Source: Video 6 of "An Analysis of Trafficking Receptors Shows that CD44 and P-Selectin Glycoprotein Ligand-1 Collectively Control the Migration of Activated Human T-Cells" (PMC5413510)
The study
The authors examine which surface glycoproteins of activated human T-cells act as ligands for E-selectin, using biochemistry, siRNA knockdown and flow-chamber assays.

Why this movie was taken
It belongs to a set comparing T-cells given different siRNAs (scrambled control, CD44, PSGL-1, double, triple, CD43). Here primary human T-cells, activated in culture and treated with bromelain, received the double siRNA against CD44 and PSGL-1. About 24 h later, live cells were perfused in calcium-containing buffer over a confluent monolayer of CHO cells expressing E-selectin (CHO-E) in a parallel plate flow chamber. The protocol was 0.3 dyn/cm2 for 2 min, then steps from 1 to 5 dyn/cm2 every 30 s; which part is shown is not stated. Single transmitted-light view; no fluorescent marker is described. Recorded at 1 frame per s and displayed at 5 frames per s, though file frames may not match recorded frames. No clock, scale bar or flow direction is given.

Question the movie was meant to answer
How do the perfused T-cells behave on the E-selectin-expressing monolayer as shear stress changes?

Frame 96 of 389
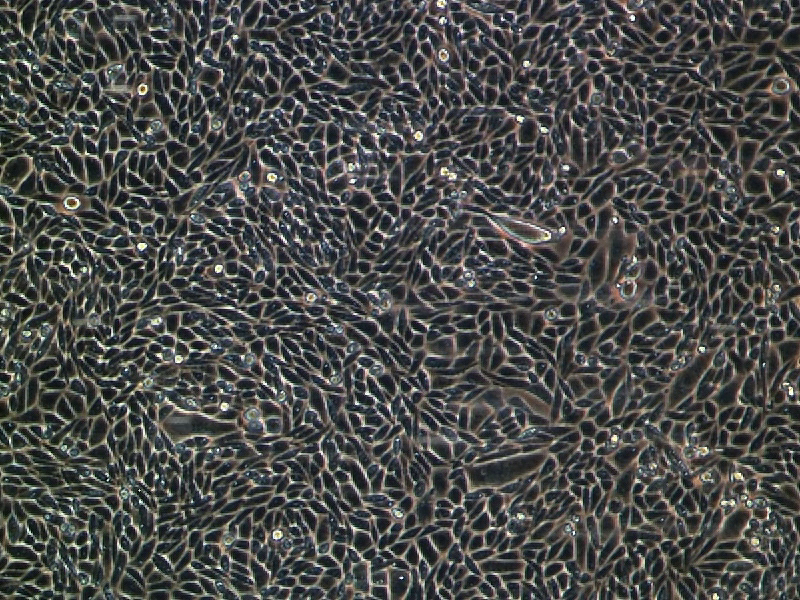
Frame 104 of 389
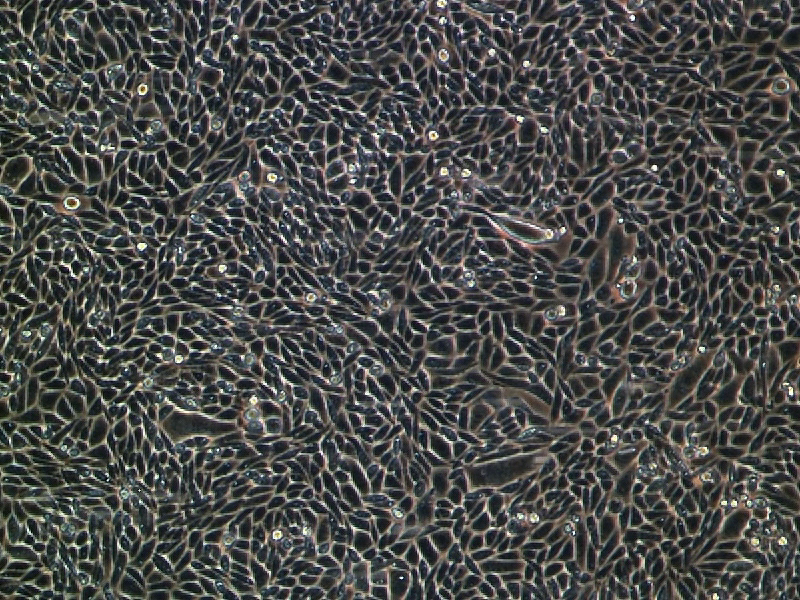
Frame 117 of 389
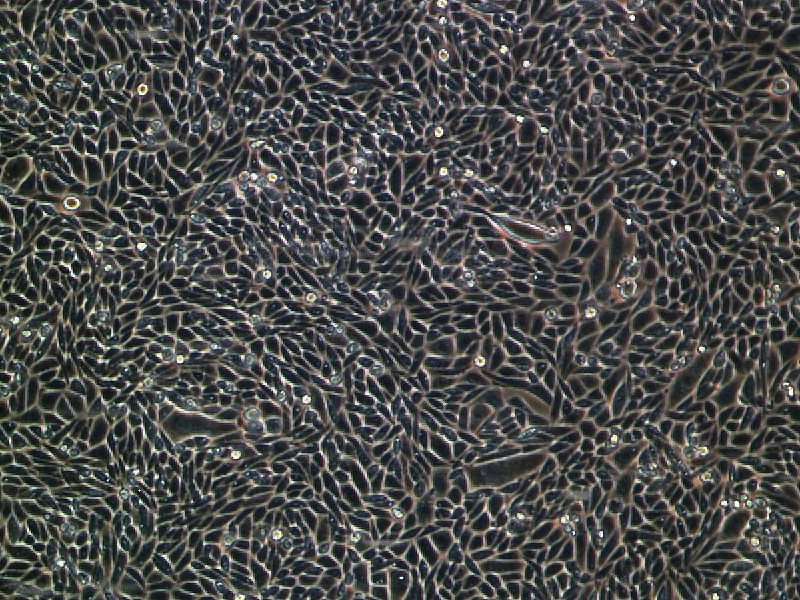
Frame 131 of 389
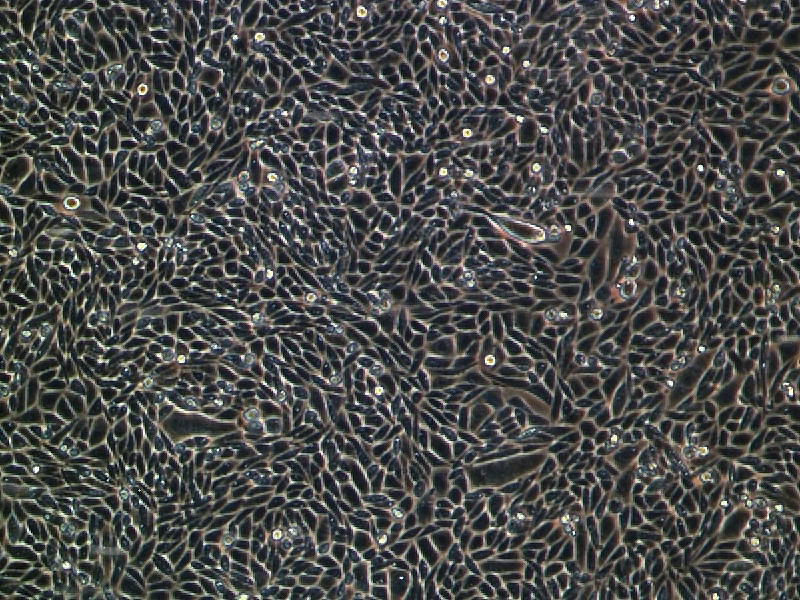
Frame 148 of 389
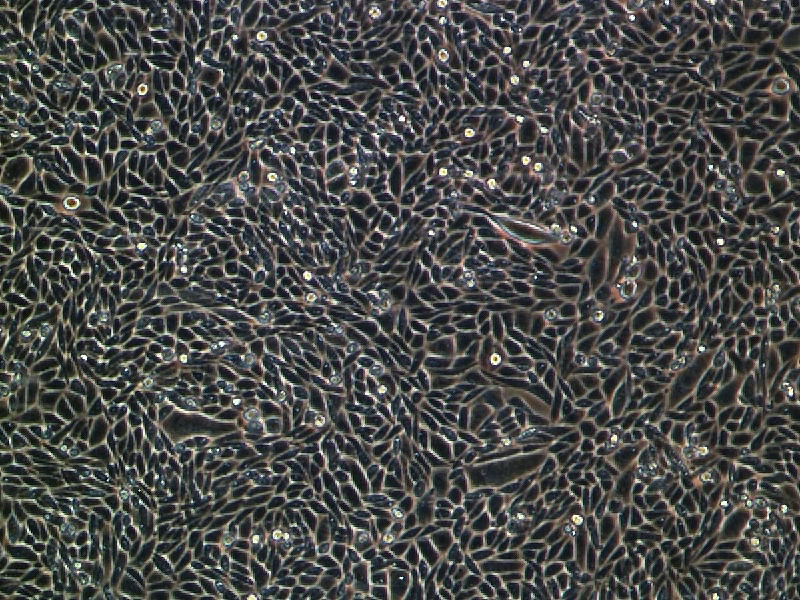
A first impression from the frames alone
One CHO cell tip serially holds T-cells: one long resident leaves, a second takes almost the same place and outlasts every later shear rise. Seen: from about frame 96 T-cells repeatedly collect at this tip. One creeps less than about two diameters between roughly frames 100 and 212, riding through the first shear rise near 183. It then slips several diameters right after the rise near 213. By about frame 233 another T-cell sits within about a diameter of the same place and hardly moves to frame 389, through the later rises. Others pause there and move on. Inference: repeated long residence by different cells points to the site as well as the cell. The raised tip could shelter cells from flow, wedge them, or carry dense E-selectin. Retention in this assay would then partly report monolayer topography, not only T-cell ligands. Identity between sampled frames is inferred.

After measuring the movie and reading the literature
One spot on the monolayer slows three T-cells
Three of six T-cells tracked over the tip of one elongated underlying cell slowed there to a near stop, with overlapping stays, but other places in the film hold cells as well and the cause was not tested.

What could not be tested comes first. The movie has no E-selectin stain, surface height or reversed flow, and I did not compare the tip with places matched for number of visitors. The cause of slowing is therefore open.

When T-cells given CD44 and PSGL-1 siRNA are washed over E-selectin-bearing CHO cells, many roll through or come loose. The reader noticed one tip of an elongated CHO cell that seemed to hold one T-cell, lose it, and hold another.

The slowing is real. The tip is bare before T-cells enter and the field barely drifts. Of six T-cells tracked over it, three stayed at least 60 frames. The first crawls there over frames 90-155. The second appears at 91 and lets go near 213, about when a flow rise is presumed. The third reaches the elongated cell by about 160, waits one or two diameters behind the second, and creeps only 11 px from frame 197 to 389. This is an overlapping queue, not a clean replacement.

Is the place special? In this movie long stops share places beyond a shift along the flow axis: 13 of 39 against 3.7 expected, and 5 verified successive pairs against 0.64. But a group of three is borderline (p=0.048), the tip was chosen after viewing, and a simpler map gives two other places 3 long stays in 7 visits against 3 in about 10 here. A stricter analysis missed the tip. Many stops were seen neither arriving nor leaving, so some may be monolayer changes.

Other movies help little. Successive use exceeds chance in one of four usable ones; Video 8 could not be tracked reliably. Stops close together at the same time exceed chance in all four, as contact between T-cells could produce.

The last resident is not unique: seven other objects, four of them bright, hold still from frame 250. Its fading phase brightness fits flattening and firm arrest, which is inferred. A sheltering raised surface is weakly supported: slow and fast positions of the same T-cell lie over equally bright monolayer here and in Video 4, though slow positions are brighter in Videos 3, 5 and 7.

The source paper counts rolling cells per flow step; Figure 4 and the passages read map no sites. The nearest paper opened describes places where several neutrophils leave through endothelium. What remains is one example on a CHO-E layer. Whether such places alter the knockdown result is untested.

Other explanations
(1) T-cell contact or queueing as a contributor (about 0.5, not exclusive). For: R1/R2 and R2/R3 overlap in time; coexisting close pairs exceed chance in main (10 vs 2.3) and 4 of 4 usable other movies. Against: R3 stayed about 175 frames after R2 left; some coexisting pairs may be clusters of monolayer bodies. (2) Raised topography, wedging or shelter (about 0.25). For: the elongated cell is phase-bright; one other long stayer (641,286) lies beside a large round body; slow positions are over brighter monolayer in Videos 3, 5, 7 (4.3+/-1.7, 7.6+/-2.0, 9.4+/-2.4 grey levels). Against: no difference in the main movie (1.2+/-3.2, n=34 tracks) or Video 4 (1.2+/-2.5, n=46); Video 8 n=2, unusable. Height not measured, and fixed bodies could bias the test. (3) Dense E-selectin: untested. (4) R3 firmly arrested and flattening as a property of that cell (about 0.4 for R3): static under later flow with fading phase brightness; seven other static objects, four bright. Adhesion molecules untested. (5) Drift, spliced frames or a pre-existing body for R1-R3: rejected.

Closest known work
PMC8437435 (opened by passage): junctional membrane protrusions of endothelial cells are hotspots for neutrophil transmigration, and its introduction says some locations favour multiple leukocytes. Same: several leukocytes use one place on a monolayer under flow. Different: crawling and diapedesis on inflamed HUVEC, not slow rolling or retention of T-cells on CHO-E. Left as new: only one described example, plus a clustering statistic in one movie. Openings only, not read: PMC10503216 (ICAM-2 and diapedesis hotspots), PMC8121105 (tricellular junctions, T-cells), PMC3110418 (rolling on patterned receptors). Six searches returned no residence map on CHO-E, which is weak evidence of absence. Secondary capture between leukocytes is established knowledge; no paper on it was opened.

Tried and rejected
Low-threshold tracker counted monolayer changes as static cells. Unmerged site map put two other places level with or above the tip. Mobile-only analysis with over-strict merging missed the known tip residents: no triplets in main; 4 of 22 paired, p=0.03; Video 7 none. The merged version recovers all three. There, >=60-frame triplets are absent in Videos 4 and 8 and pairs in Video 8 are not above chance (p=0.17); at >=40 frames several other places in main reach three or four. The analysis was adjusted after seeing the tip, so its p-values are exploratory; identity swaps were not corrected. Checks failed; Video 3 failed in a check and was redone at a higher threshold on 330 frames. Twelve-frame difference spikes look like codec keyframes (inference).

